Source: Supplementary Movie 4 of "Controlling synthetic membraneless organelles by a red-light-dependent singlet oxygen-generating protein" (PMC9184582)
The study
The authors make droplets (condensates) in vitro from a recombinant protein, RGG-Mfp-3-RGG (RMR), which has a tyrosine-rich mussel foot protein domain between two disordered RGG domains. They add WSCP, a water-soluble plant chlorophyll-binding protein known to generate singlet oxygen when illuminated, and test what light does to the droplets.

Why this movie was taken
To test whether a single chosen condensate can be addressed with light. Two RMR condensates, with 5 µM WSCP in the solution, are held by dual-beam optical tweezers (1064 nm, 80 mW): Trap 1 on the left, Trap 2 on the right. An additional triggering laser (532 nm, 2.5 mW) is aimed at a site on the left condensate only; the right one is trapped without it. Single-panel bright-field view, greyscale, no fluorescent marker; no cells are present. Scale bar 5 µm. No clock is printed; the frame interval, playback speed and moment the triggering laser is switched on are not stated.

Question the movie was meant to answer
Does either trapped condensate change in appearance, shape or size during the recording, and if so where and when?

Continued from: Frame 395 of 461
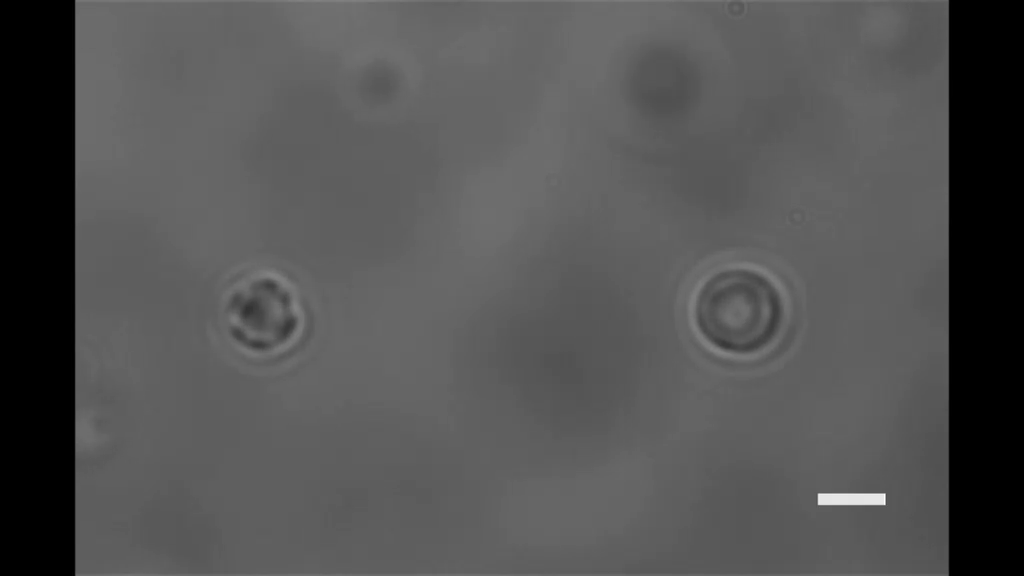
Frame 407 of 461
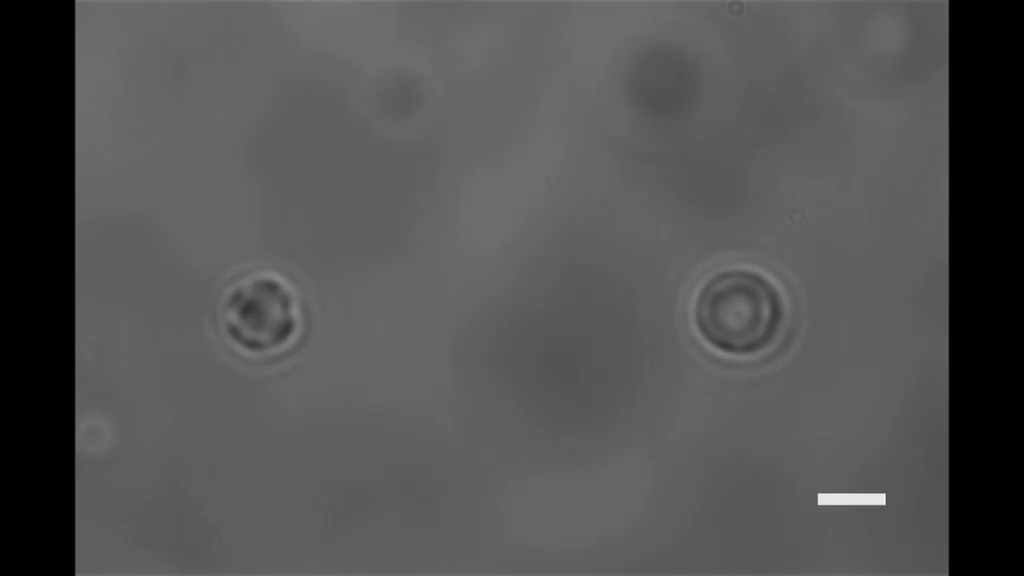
The targeted condensate remains arrested, with no visible sign of further reaction, relaxation or dissolution. Through frame 407 its dense outer-left region, upper lumps, lower rim and the notch facing the right trap keep the same neighbours, at a diameter of about 5 µm. The lumps look slightly softer, the pattern is turned by a few degrees and the body sits up to about 0.2 µm farther from the right trap, within the rocking seen before, so a small tilt or height change is more likely than network rearrangement.

The right condensate is still changing gradually: the knot in its lower rim is darker and its bright centre is becoming patchy, although the droplet is still close to round. Its slow drift contrasts with the target's rapid early change, as a much weaker light dose could produce, but this movie does not show what drives it. The untrapped body above the target, probably another condensate, travels about 2 µm, mostly sideways toward the right trap, so the surrounding solution is still fluid.

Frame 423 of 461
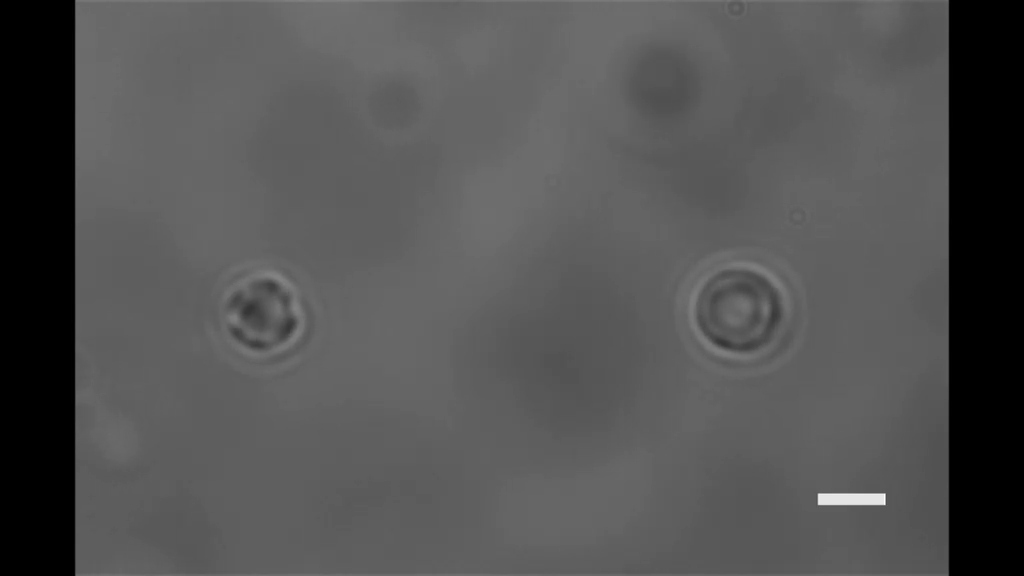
The untargeted right condensate now deforms visibly, though far less than the target did. By frames 414–423 its outer flank, on the side away from the target, bulges slightly and the rim below it flattens, while the knot in its lower rim is darker and its central bright area is mottled. Surface tension should quickly erase such corners in a liquid droplet, so its surface has probably begun to stiffen. The change resembles the target's first stage, a rim that loses its smoothness at particular spots, but it has developed much more slowly.

The targeted condensate did not visibly change and remains arrested, its lumps and the notch facing the right trap in the same places at about 5 µm across. Crosslinking and tight aggregation remain equally compatible with this. The untrapped body at the lower left, probably another condensate, moves roughly 2 µm farther into view while growing fainter, and the one above the target moves only about 0.5 µm, so the solution is still fluid.

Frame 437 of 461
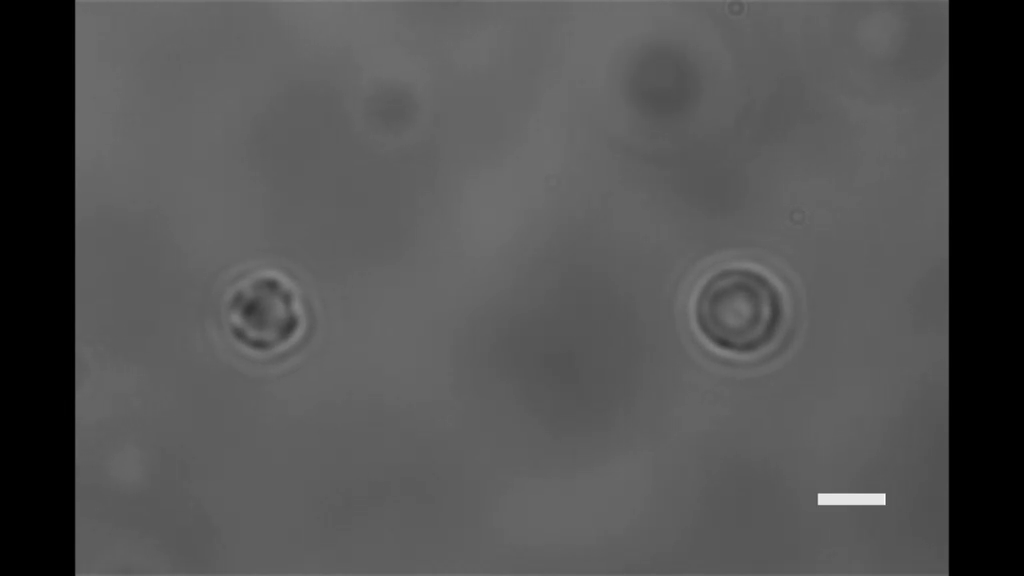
The targeted condensate did not visibly change and remains arrested: its dense outer-left region, upper lumps, lower rim and the notch facing the right trap keep the same neighbours through frame 437, at a diameter of about 5 µm. It ends 0.1–0.2 µm nearer the right trap with this pattern intact, so one stiff body is probably jostling in its trap rather than its network rearranging.

The right condensate keeps its new defects through frame 437: the dark knot in its lower rim, the bulge and flattened stretch on its outer flank, and a mottled centre. Their persistence while the droplet jostles means they are not a momentary focus effect, and it suggests contacts too long-lived to let the surface round up again. The untargeted droplet is therefore no longer an unchanged control, although it still looks much more even than the target. The faint untrapped body at the lower left moves roughly 2 µm farther into view and downward, and the one above the target moves about 1 µm, so the surrounding solution is still fluid.

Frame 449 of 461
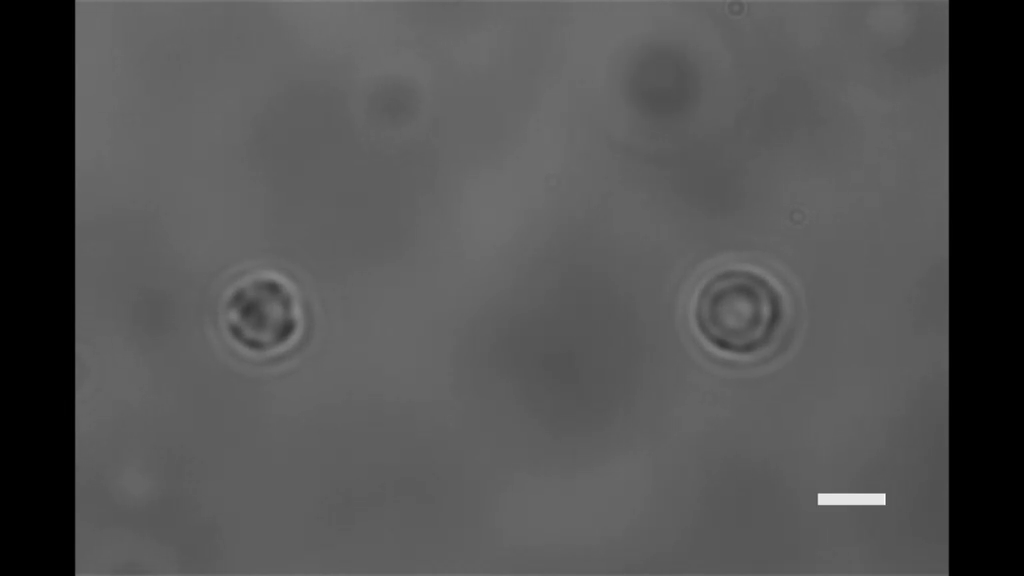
The right condensate continues to become less even, while the target stays arrested. By frames 440–449 the right droplet's inner dark ring is uneven, with a heavier upper part and a break on its lower side, its centre is split into brighter and darker patches, and the knot and flattened flank remain on its rim. This is probably a slow loss of uniform, liquid-like structure, perhaps from low light exposure of WSCP; slow trap heating or ageing cannot be ruled out.

Through frame 449 the target's dense outer-left region, upper lumps, lower rim and notch keep the same neighbours, at about 5 µm across. It moves back about 0.1 µm away from the right trap, so one stiff body is still jostling, with no sign that its chains are flowing or reacting further. A faint, dark, out-of-focus body, probably another untrapped condensate, becomes visible about 8–9 µm from the target on its outer side by frames 441–443, and the lower-left body moves nearly 2 µm, so the solution remains fluid.

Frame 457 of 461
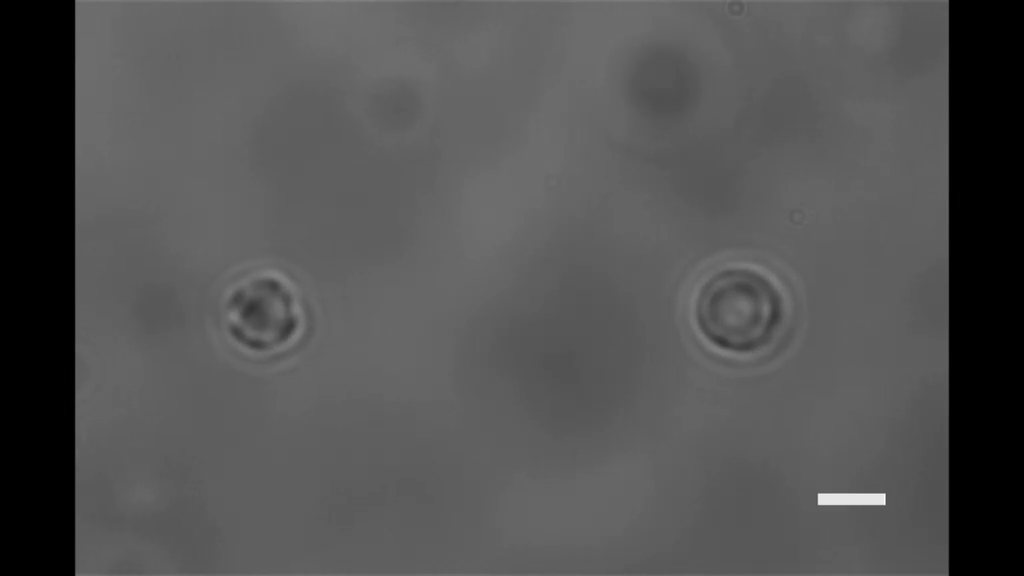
The targeted condensate remains arrested to frame 457: its dense outer-left region, upper lumps, lower rim and notch keep the same neighbours, at about 5 µm across. Apart from rocking by a few degrees, this pattern has lasted since about frame 119 without its protein flowing back into a uniform liquid. Durable crosslinks, probably from WSCP-driven oxidation, or tight aggregation would both explain this.

The right condensate's inner rings fade abruptly at frame 452 and return by frame 456, probably a brief height shift in the trap. Its defects survive that shift: the dark knot, the bulged and flattened outer flank and the patchy, broken inner ring are all present before, during and after it, so they belong to the droplet rather than to focus. The outline now departs from a circle by nearly twice as much as at the start, and the apparent diameter is about 5% smaller. The untargeted droplet thus ends mildly deformed and probably partly stiffened, so it shows that the target responds first and far more strongly, not that the neighbour stays unchanged.

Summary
RMR condensates are protein-rich droplets held by weak, exchangeable contacts between disordered RGG domains and a tyrosine-rich Mfp-3 block, so surface tension normally keeps them round. WSCP adds light sensitivity: illuminated chlorophyll makes short-lived singlet oxygen (PMC5548782), which could oxidise tyrosines and crosslink chains.

At frame 1 both trapped condensates are round and smooth-edged, about 5 and 6.5 µm across. At frame 12 the targeted one jumps about 0.5 µm, probably as the triggering beam comes on, and from frame 14 its outer-left flank changes. Dense lumps appear by frame 27 and reach most of the interior by frames 36–45, when the outline becomes angular. A second rearrangement gathers the outer flank into a compact lump at frames 60–74. The body then turns nearly 30° clockwise between frames 98 and 111. From about frame 119 the pattern persists with small rocking, at about 5 µm across. This lasting unevenness suggests that the liquid became a stiff network, through crosslinks or tight aggregation. The right condensate stays smooth until about frame 300, then slowly develops a dark rim knot, a flattened flank and a broken inner ring. No clock is printed, so rates in seconds are unknown.

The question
Both condensates change, but very unequally. The left one changes from frames 12–17, is lumpy and angular by frames 36–45, remodels further to about frame 74 and then persists to the end with little change in diameter. The right one changes late and mildly: a rim knot is faint near frame 310 and clear by about 350, local flattening is visible from about frame 420, and its apparent diameter is about 5% smaller at the end, partly perhaps from a height change.

The movie shows clearly that the targeted droplet responds first and far more strongly. It only partly shows that the triggering laser and WSCP cause this: laser onset is not marked, and there is no WSCP-free droplet under 532 nm light. It does not show that the neighbour is fully spared, and it cannot identify the chemistry.

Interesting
First, the targeted protein separates into dense lumps and paler gaps without clear overall shrinkage. Chains may contract locally around solvent-rich pockets. I am fairly sure of the unevenness, but not of its composition. Labelled RMR with confocal or quantitative phase imaging could map density, while FRAP and mass spectrometry for dityrosine could test arrest and crosslinking.

Second, the change starts at one flank, spreads, and largely stops after about frame 74, apart from turning. The reactive sites may run out; bleaching of WSCP is possible but less favoured, because its chlorophyll is unusually photostable (PMC5548782). The order is clear; the cause is a guess. Moving or pulsing the beam, following chlorophyll fluorescence and adding a singlet-oxygen quencher would test this.

Third, the untargeted droplet, about 36 µm away, slowly becomes uneven. That gap far exceeds singlet oxygen's usual reach, so stray 532 nm or lamp light acting on its own WSCP is likelier than spread from the target; trap heating, ageing or a stuck small condensate are alternatives. In the same study's movies, broad illumination makes an RMR/WSCP condensate lumpy, and with 1 µM WSCP the untargeted droplet stays round, which fits a light-dose effect without proving it. Trapping one droplet with no triggering beam, with dimmed lamp light or without WSCP, would separate these.

